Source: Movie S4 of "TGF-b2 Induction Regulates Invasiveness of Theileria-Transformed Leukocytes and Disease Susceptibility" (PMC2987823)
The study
Theileria annulata is a parasite that infects and transforms cattle leukocytes. The authors compare infected macrophage lines from disease-susceptible Holstein-Friesian and disease-resistant Sahiwal cattle, and test what TGF-b signalling and Rho-kinase (ROCK) do in their shape, actin structures, motility and invasion.

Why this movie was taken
It is the drug-treated counterpart of an untreated movie (Movie S3). H7 cells, a T. annulata-infected Holstein-Friesian macrophage line, were embedded in a three-dimensional gel of fibrillar collagen in a glass-bottom dish and filmed 24 h later. The ROCK inhibitor H-1152 (10 µM) was added 1 h before imaging. There is one panel, in transmitted light (the methods say DIC), with no fluorescent marker. The printed clock runs from 0 to 15 min. The caption gives 3 s intervals, but the file has 201 frames, which would be about 4.5 s each, so the exact spacing is uncertain. Scale bar 10 µm.

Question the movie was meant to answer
How do the shape, surface and position of an infected macrophage in collagen behave over time when ROCK is inhibited?

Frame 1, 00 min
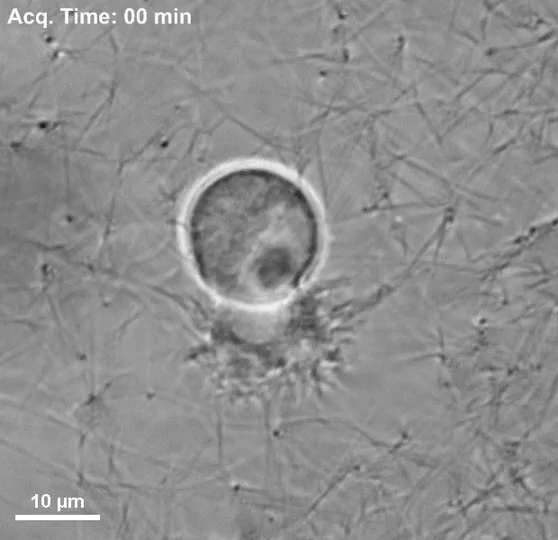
A single *Theileria annulata*-infected macrophage sits in a mesh of collagen fibrils, which it must grip or squeeze through to move. In such cells the schizont lives free in the cytoplasm and keeps its host dividing and motile. Normally, ROCK raises myosin II activity, partly by restraining myosin phosphatase. The contracting actin cortex then pressurizes the cytoplasm, which in other amoeboid cells drives blebs and rounded, squeezing movement. H-1152 should weaken that contractility, so the movie tests whether shape change and displacement continue without it.

After about an hour in the drug, the macrophage is round, about 16 µm across, and most of its margin is smooth, with no obvious blebs. Being round does not show high cortical tension, as a weakly attached cell can also round up. The cell is nonetheless polarized: at one pole, a pale, rounded zone, possibly a protrusion, adjoins a dense, bristly fringe where fibrils converge. The bristles could be fine cell protrusions, collagen gathered by earlier pulling, or both. Inside, a dark body about 4 µm wide lies near that pole beside granular material. Without a marker, I cannot assign it to nucleus, parasite or vacuole. One frame cannot show whether the cell is moving or pulling.

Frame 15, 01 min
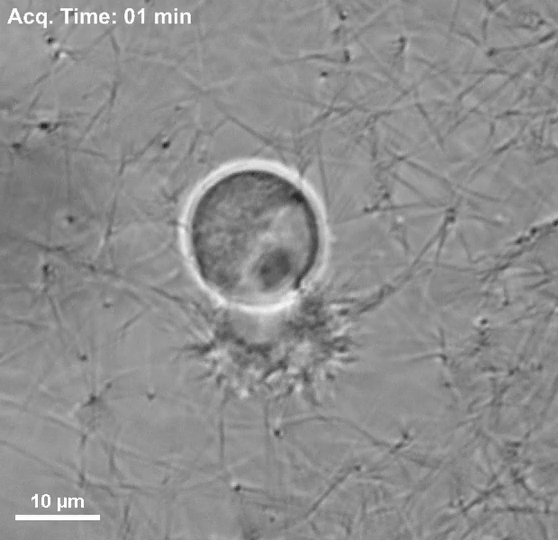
The macrophage keeps one pole active while its body stays put. The bristles at that pole lengthen, shorten and rearrange from one moment to the next, whereas collagen fibrils elsewhere hold their pattern, so much of the fringe is the cell's own protrusions, perhaps mixed with collagen. Actin polymerization, through Arp2/3 or formins, could drive such fine projections without ROCK, so the drug has evidently not stopped surface dynamics here. Without an actin marker, this mechanism is a guess.

The fringe extends slightly on one flank, and the pale zone beneath the body becomes less distinct, perhaps as the protrusions reorganize over it. The body remains round and bleb-free, with its dark inclusion in place, and its tiny shift matches the drift of the gel. Nearby fibrils show no clear inward pull. Protrusion is therefore not yet coupled to movement, which fits weakened contractility but could also be a pause in an uninhibited cell.

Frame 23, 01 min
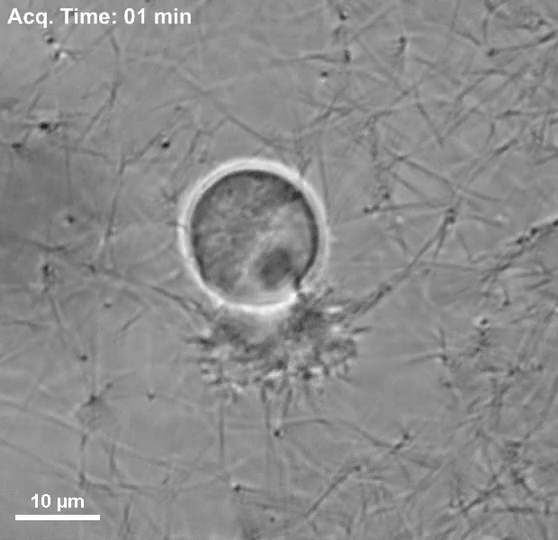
The macrophage starts to draw on the collagen at its protrusive pole, though it does not advance. Over about 20 seconds the thick fibril bundle beside the fringe shifts roughly 0.2 µm toward the cell and loses a small kink, while its far node and distant collagen stay within about 0.05 µm. Slack is probably being taken up by spikes that touch the bundle's near end, using residual myosin or retraction of actin-rich tips, although a change in the bundle's depth could add to the shift.

Meanwhile the fringe keeps remodelling. On one flank, long, pointed projections give way to shorter, blunter tips and gather into a scalloped lobe. At the far edge, a slender process appears along a line toward a fine collagen node; it could be a cell spike or a fibril moved by the cell. Growth in one place is offset by retraction in another. Darker fringe material encroaches on the pale zone, which fits protrusions folding over it better than a bleb inflating from the body. The rounded body and its dark inclusion remain in place.

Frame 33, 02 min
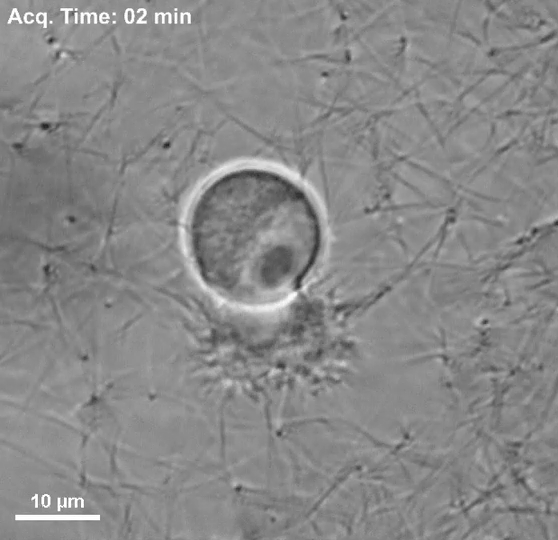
The macrophage keeps turning over its protrusions while its body stays anchored, so the drug has left a cell that can probe the collagen but still does not advance. Over roughly 40 seconds the scalloped lobe on one flank breaks up into separate short spikes, and the fringe becomes a more evenly radiating fan. Individual tips change within seconds, yet the fan's reach hardly grows. At the far edge, a dark spike lines up with a fine fibril and seems to lie along it. This fits rapid actin assembly balanced by disassembly or retraction, with too little grip or contraction to carry the body forward, though force was not measured.

The fringe remains joined to the body beside a dark notch in its margin, probably where the protrusion emerges. The pale zone persists without closing further, so its earlier narrowing now looks like fluctuation rather than progressive folding. Inside, the dark body gains a crisper oval outline and a paler surround, perhaps by shifting slightly in depth; its identity stays open. The round margin shows no bleb. The thick bundle keeps its small inward displacement, now about 0.2 µm or slightly more, so weak pulling probably continues.

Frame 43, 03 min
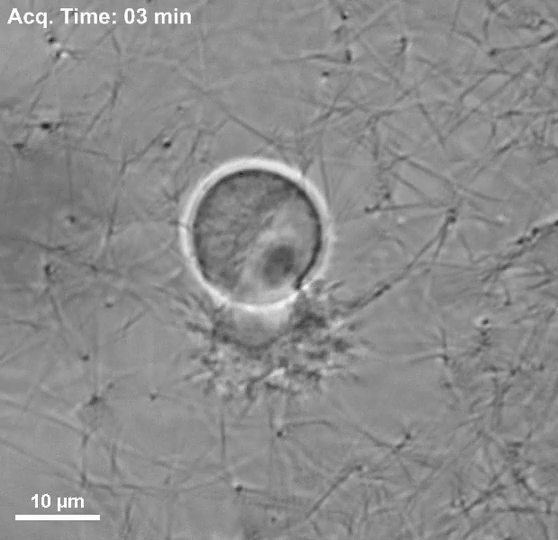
The macrophage sweeps a long, slender process through the collagen at the far edge of its fringe, probing sideways rather than advancing. The process separates from a fine fibril, then swings about 2.5 µm away from the bundle side within roughly 30 seconds. It is probably a filopodium-like spike pivoting at its base, though a loose fibril end moved by the cell would look similar. At that base, part of the outer fringe joins into a dark, bent ridge several micrometres long, which then pales but is still present. This is probably a ruffle or fold of actin-supported membrane, although tips crossing in depth could look similar.

Beside the marginal notch, short spikes fan out along the cell's flank, so protrusion shifts locally while the polarity holds. The pale zone gains a clearer, smoothly curved outer border. It may be a thick, granule-poor base of the protrusion, but a shallow bleb or a gap beneath the body cannot be excluded. The round body moves only a fraction of a micrometre and the bundle's far node stays put, yet the bundle between node and fringe shifts another 0.1 to 0.2 µm toward the cell. Traction is thus weak but present.

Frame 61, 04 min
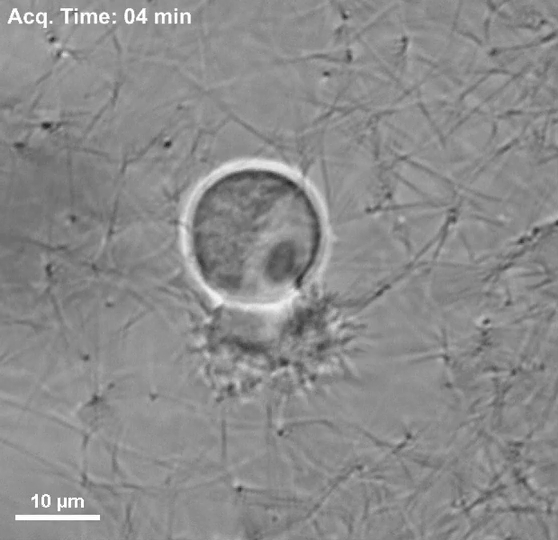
The macrophage brings its sweeping process back and briefly spreads membrane toward a fine fibril, while also reorganizing the base of its protrusion. The process returns over about half a minute; then slender arms converge on the fibril and a tapered, triangular extension fills between them before withdrawing within roughly half a minute. Spikes that meet a fibril may template such a web of membrane, though overlap in depth could contribute. The fibril and its node move little, so this contact does not become a foothold.

The smooth curved border of the pale zone breaks up and is replaced by a flatter, dark, irregular band, and the nearby body margin flattens slightly. The border's loss without visible withdrawal into the body favours a remodelling protrusion base over a simple bleb. Spikes beside the marginal notch thicken into a dense, radiating tuft, while the longest ones on the opposite flank shorten. Inside, the dark body becomes a sharper, more elongated oval, perhaps by turning or changing depth. The thick bundle stays displaced about 0.4 µm toward the cell although its far node is fixed, so the tuft probably holds it under light tension without moving the body.

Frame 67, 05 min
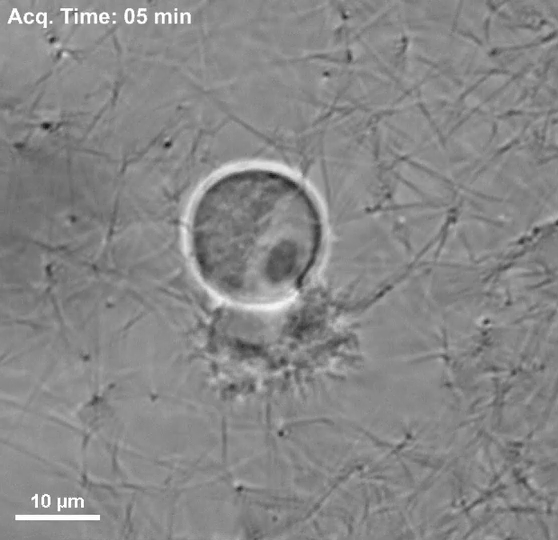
The macrophage is consolidating protrusions on one flank while the rest of its active pole keeps much the same layout. Over roughly half a minute, the separate, radiating spikes on the side facing the thick fibril bundle shorten and thicken, then merge late in the interval into a blunt, ragged lobe. This is probably spikes being drawn into a small ruffle as branched actin fills in between them, although tips overlapping in depth could look similar. The outermost fringe draws back slightly, so the cell again gains no reach.

The dark band across the protrusion's base persists, making it steadier than the tips, and the adjoining body margin curves a little more. The earlier flattening may therefore have been a small fluctuation. The body and its dark inclusion hold position, while the bundle eases back by about 0.1 µm. The change suggests that its small inward displacement depends on which spikes hold it, and that loss of the longer spikes lets some tension go. No bleb appears.

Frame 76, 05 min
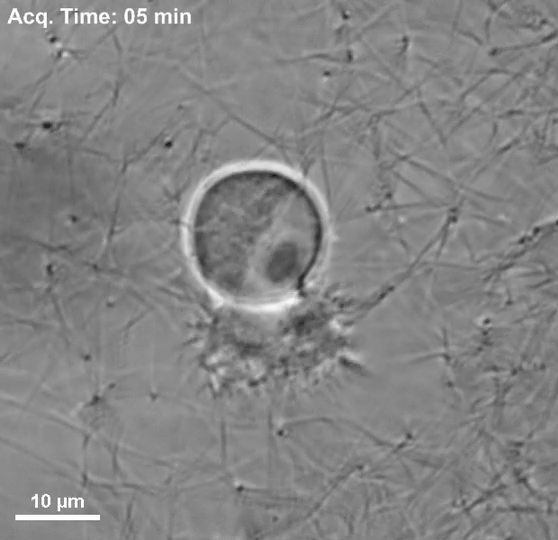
The macrophage sends out a broader, tapered projection from the flank facing the thick fibril bundle, and rebuilds the rest of its fringe around it. The projection appears within about 5 to 10 seconds, reaches roughly 3 µm beyond neighbouring tips and persists with small changes in width and angle. Bundled actin could support it, or it could be a ruffle seen edge-on. Such rapid appearance may also include tilting into focus, so I would not read it as a pure growth rate. Beside the marginal notch, the ragged lobe loosens into separate spikes again, so the consolidation was brief.

The dark band at the protrusion's base fades and breaks up while mottled material fills much of the pale zone, so the band is less stable than I suggested. This favours a mobile, folding membrane there over a fixed gap. The new projection points away from the bundle and does not draw it in: the bundle instead relaxes by a further 0.1 to 0.2 µm, to about 0.1 to 0.2 µm inward of its starting line. The round, bleb-free body stays in place.

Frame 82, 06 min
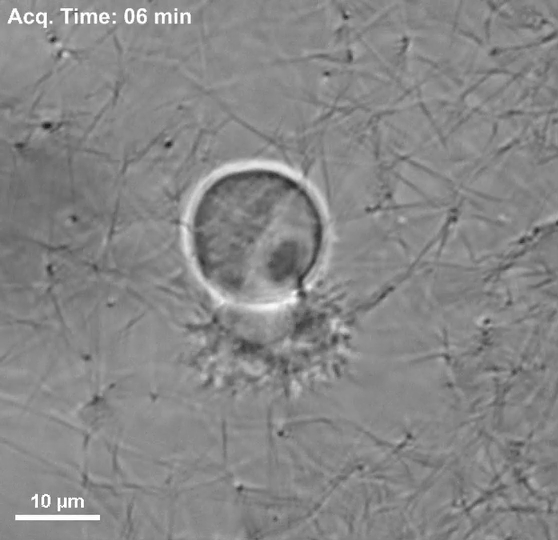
The macrophage abandons its broad projection and returns to a fan of many short spikes, so the larger protrusion did not mature into a lasting, load-bearing arm. Over roughly half a minute, the projection first persists, then disappears within about 5 seconds. It probably retracted or folded out of the focal plane; loss of actin support is possible but not shown. The flank facing the thick fibril bundle, including the area beside the marginal notch, then carries finer, separate, radiating spikes.

As the projection goes, the pale zone clears and regains a smooth, curved outer border, which holds for the rest of the interval. My earlier preference for a wholly mobile fold now looks too strong: a rounded, granule-poor base may persist beneath shifting membrane, and a shallow bleb is again possible. Collagen nearby stays similarly sharp, so a general focus change is an unlikely cause. The body holds position and the bundle stays at its partly relaxed place, so the lost projection was probably carrying no load on it.

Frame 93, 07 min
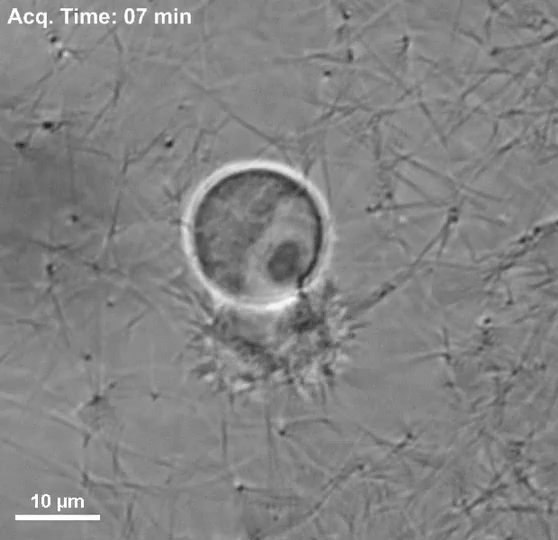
The macrophage again folds material over the base of its protrusion while keeping its body in place. Over roughly 40 seconds the pale zone gradually loses its smooth outer border, and by the end a dark, irregular band crosses it obliquely, with denser material encroaching from below the marginal notch. This clear-then-covered state has now recurred, so the base I suggested might persist is at best intermittently visible. Nothing is seen withdrawing into the body, so shifting membrane folds, probably actin-supported, explain this better than a retracting bleb, though overlap in depth still limits the reading.

Beside the notch, scattered spikes thicken into a darker tuft that reaches a little farther along the body's flank, while tips on the opposite flank look sharper and straighter. Total reach hardly changes. The dark body again gains a crisper oval outline, perhaps through a small tilt or depth shift. The thick fibril bundle changes by less than about 0.05 µm, so this round of protrusion adds no measurable pull to the slight inward displacement that remains.

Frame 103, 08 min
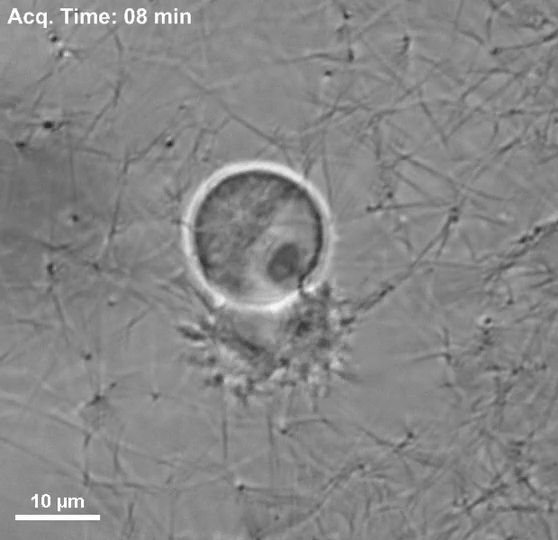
The macrophage shifts protrusion toward the flank farther from the thick fibril bundle, while its body stays anchored. Over roughly half a minute, slender spikes there give way to a few thicker, dark, finger-like projections. One is distinct by mid-interval and then persists, reaching a micrometre or two beyond its earlier neighbours. Local actin assembly or merging of spikes could produce it, as could a fold tilting into focus. Meanwhile, the sharp tips at the far edge become blunt and knobbly, and the tuft beside the notch becomes more compact, with shorter outer spikes. Gain on one side is thus again paired with loss on the other.

The oblique dark band persists across the protrusion's base, leaving the pale zone partly covered, so this fold outlasts some of its predecessors. A small bright corner sharpens where the protrusion meets the body on the growing flank, possibly membrane held taut there. On the other flank, the bundle creeps back toward the cell by about 0.1 µm as the tuft becomes compact, consistent with a slight pull resuming as its spikes shorten. The round body shows no bleb and no matching advance: protrusion remains uncoupled from displacement in the drug.

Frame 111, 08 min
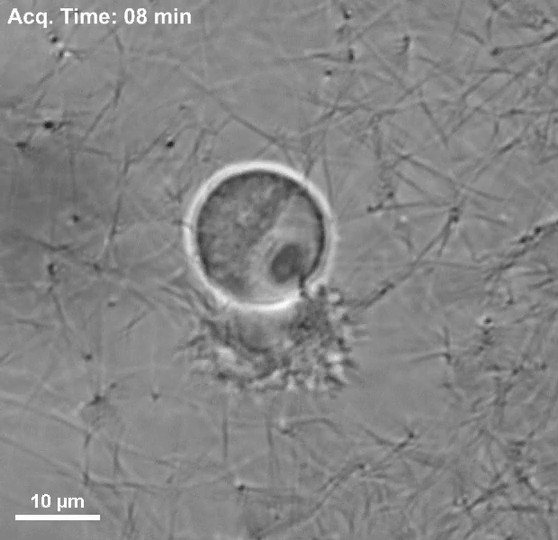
The macrophage dismantles the thick finger on the flank farther from the fibril bundle, so that projection, like the earlier broad one, does not become a stable arm. It thins and frays over about 20 to 30 seconds, leaving fine, short spikes, which suggests that its actin support was lost or split among smaller protrusions. A slender spike also pokes out from the far edge and is gone within about half a minute. The outermost tips then draw back by roughly a micrometre into a more even edge, while spikes facing the bundle sharpen and splay slightly outward. The bright corner beside the lost finger fades without any recoil of the body, so my suggestion of taut membrane there now has little support.

At the protrusion's base, the straight oblique band becomes a curved border around a partly greyed pale zone, consistent with a fold shifting rather than withdrawing. The marginal notch darkens and reaches inward toward the dark body, perhaps as a deepening crease, though a depth shift could do the same. The round body moves only about 0.2 µm and stays bleb-free, while the bundle's near part swings about 0.1 µm toward it, so pulling stays slight.

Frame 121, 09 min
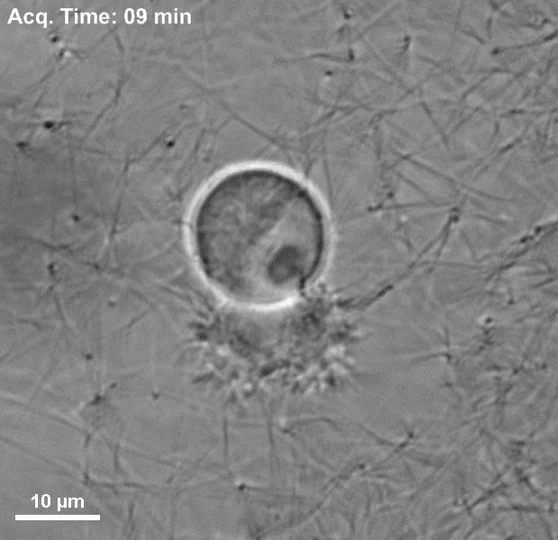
The macrophage breaks a joined edge of its fringe back into separate projections, again without moving its body. Over roughly half a minute, the dark, folded outer rim on the side farther from the fibril bundle gives way to blunt, radiating fingers, leaving a short dark ridge near the middle of the fringe. A ruffle dividing into actin-supported spikes would explain this, although tilting through the focal plane could contribute. The farthest tips gain less than about a micrometre. On the same flank, spikes gather into a dark knot by mid-interval, then splay into a tuft.

The curved fold across the protrusion's base becomes fragmented and mottled, so it too is short-lived. The crease at the notch persists but reaches no deeper. Inside, a straight boundary between granular and clearer material sharpens, perhaps through slight internal tilt. A dark spike beside the notch now meets the near end of the thick bundle and lies nearly in line with it. The bundle's far node stays put, but the stretch between moves 0.1 to 0.15 µm closer to the cell, to about 0.4 µm from its starting line. Contact and pull thus coincide, though causation is inferred. The body remains round and bleb-free.

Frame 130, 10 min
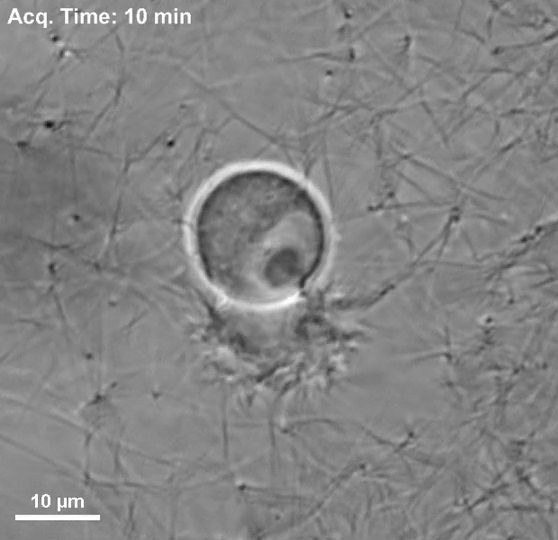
The macrophage extends and withdraws a set of spikes within one short cycle, so its protrusive machinery stays fast but the gain is not kept. Within the first 5 to 10 seconds, slender tips push out by roughly a micrometre at the fringe's far edge. Over the next half minute they shorten, and tips on the side farther from the fibril bundle draw in, leaving a narrower fringe. Actin assembly followed by disassembly would explain this, though tilting through focus may exaggerate it. On the bundle side, the tuft beside the notch condenses into a thick, dark spike against the bundle's near end, which curves toward it, and a tapered projection points outward beside it. The short dark ridge in mid-fringe persists and lengthens slightly, outlasting the tips around it.

As the dark spike thins late in the interval, the bundle eases back by about 0.1 µm, which suggests that this contact bore some load. The mottled cover over the protrusion's base partly clears, another reversal of the folding. Inside, the straight granular boundary curves around a rounded clear region and the dark body looks rounder, consistent with slow internal rearrangement or tilt. The body stays put, with no bleb.

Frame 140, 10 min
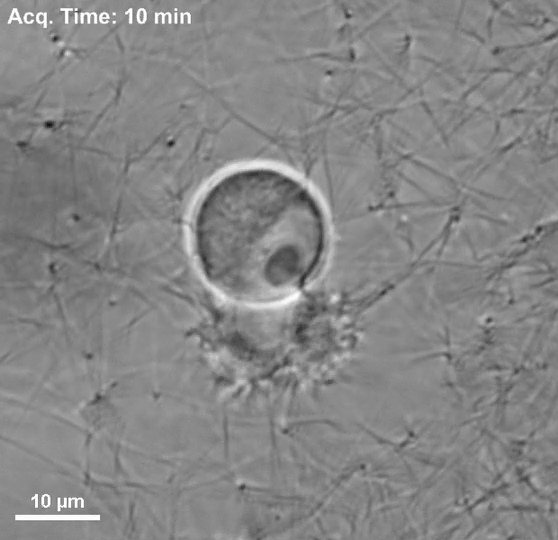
The macrophage gathers its bundle-side protrusions into one broad, frilled lobe, the fullest that flank has looked. Within about 5 to 10 seconds, a small rounded tuft swells beside the marginal notch. Over the next 10 seconds or so, material fills the space between it and the outer spikes, and the lobe then persists while its short tips keep changing. Branched actin spreading between spikes could build such a ruffle, though folds rising into focus would look similar. The sharp spikes that had pointed along the thick fibril bundle are shortened or absorbed. The bundle nevertheless stays about 0.3 µm inward of its starting line, so losing those spikes does not free it, and other contacts or lasting slack may hold it there.

The pale zone clears further between darker flanks, consistent with covering folds moving aside. Inside, the granular boundary straightens again and the dark body regains its oval outline; that reversal favours slight tilt or depth change over the steady rearrangement I suggested. The body stays round, bleb-free and in place, so protrusive remodelling in the drug remains uncoupled from displacement.

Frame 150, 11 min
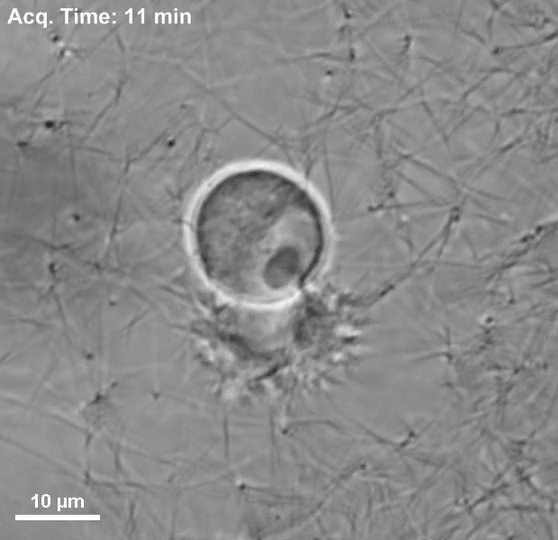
The macrophage turns its broad, frilled bundle-side lobe back into a spray of separate spikes, so even that full lobe lasted less than a minute or so. The frilled edge is still rounded for the first 10 seconds, then sharpens into straight, outward-pointing tips that persist and reach about a micrometre farther. Actin bundling into spikes at a ruffle's edge, or the ruffle retreating between them, could produce this; tilt into focus may sharpen the tips. Near the notch, a dark spike now meets or overlaps the near end of the thick fibril bundle. The bundle draws in by about another 0.1 µm in mid-interval and then eases back, so the cell's hold on it fluctuates.

On the opposite flank, a compact dark patch spreads into an oblique band along the pale zone's edge, while tips at the far edge blunt into a knobbly cluster. The mid-fringe ridge, the most durable fold here, darkens and straightens. The body stays round, bleb-free and in place: the drug-treated cell reshapes its contacts and tugs slightly on them, without moving itself.

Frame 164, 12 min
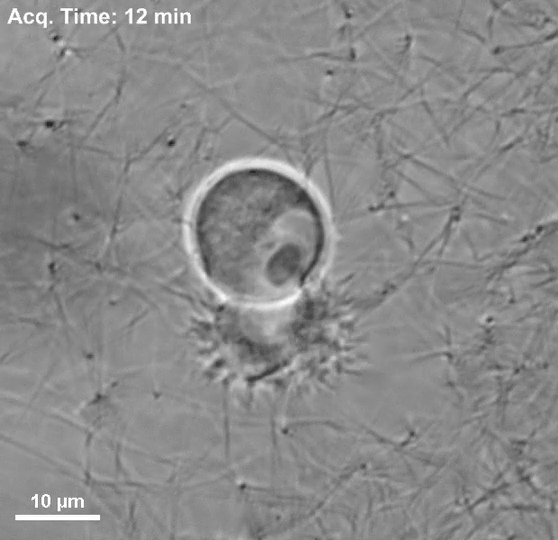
The macrophage spreads its spikes more evenly around the active pole, while its total reach stays about the same. Over roughly a minute, the bundle-side spray first splays and shifts. Later, the blunt, folded material on the opposite flank separates into short, radiating spikes, so both flanks end as similar fans. Local actin bundling along a shared membrane edge could produce this, though tips tilting into focus may add to it. The blunt cluster at the far edge meanwhile draws back slightly.

The mid-fringe ridge lengthens to about 7 µm and darkens as the tips around it change, which strengthens its reading as a comparatively durable fold. Denser material thickens behind it, confining the pale zone to a brighter patch against the body. The spike that met or overlapped the fibril bundle no longer does so clearly, and the bundle relaxes by just under 0.1 µm while its far node stays put. That fits release of a light load, though other contacts may share it. Inside, the clear region regains a curved border, consistent with slight tilt. The round, bleb-free body shifts only about 0.3 µm.

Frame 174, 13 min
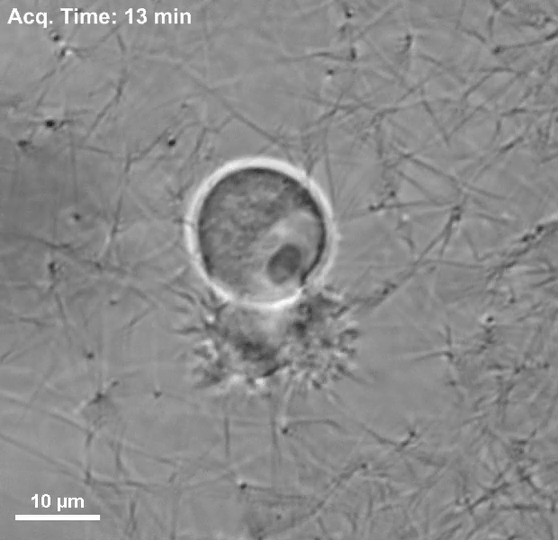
The macrophage shifts protrusion toward the flank farther from the thick fibril bundle and shortens its most durable fold, still without moving its body. Over roughly 40 seconds, slender spikes beside the body on that flank lengthen and splay, some reaching a micrometre or two farther. Actin bundling could drive them, although fibrils converge there and may make some tips look longer. On the bundle side, outer spikes shorten by about a micrometre into a denser, knobbly edge, so gain and loss are again paired.

The mid-fringe ridge shortens from about 6.5 to 4 µm but remains dark and in place, so its ends are remodelled while its core persists. The lost part probably unfolded or broke up, though tilt out of focus could contribute. Mottled material spreads over the pale zone. Inside, the clear region loses its curved border again, which fits tilt. The body remains round and bleb-free. The bundle stays about 0.2 µm inward of its starting line without further change, so the knobbly edge adds no pull.

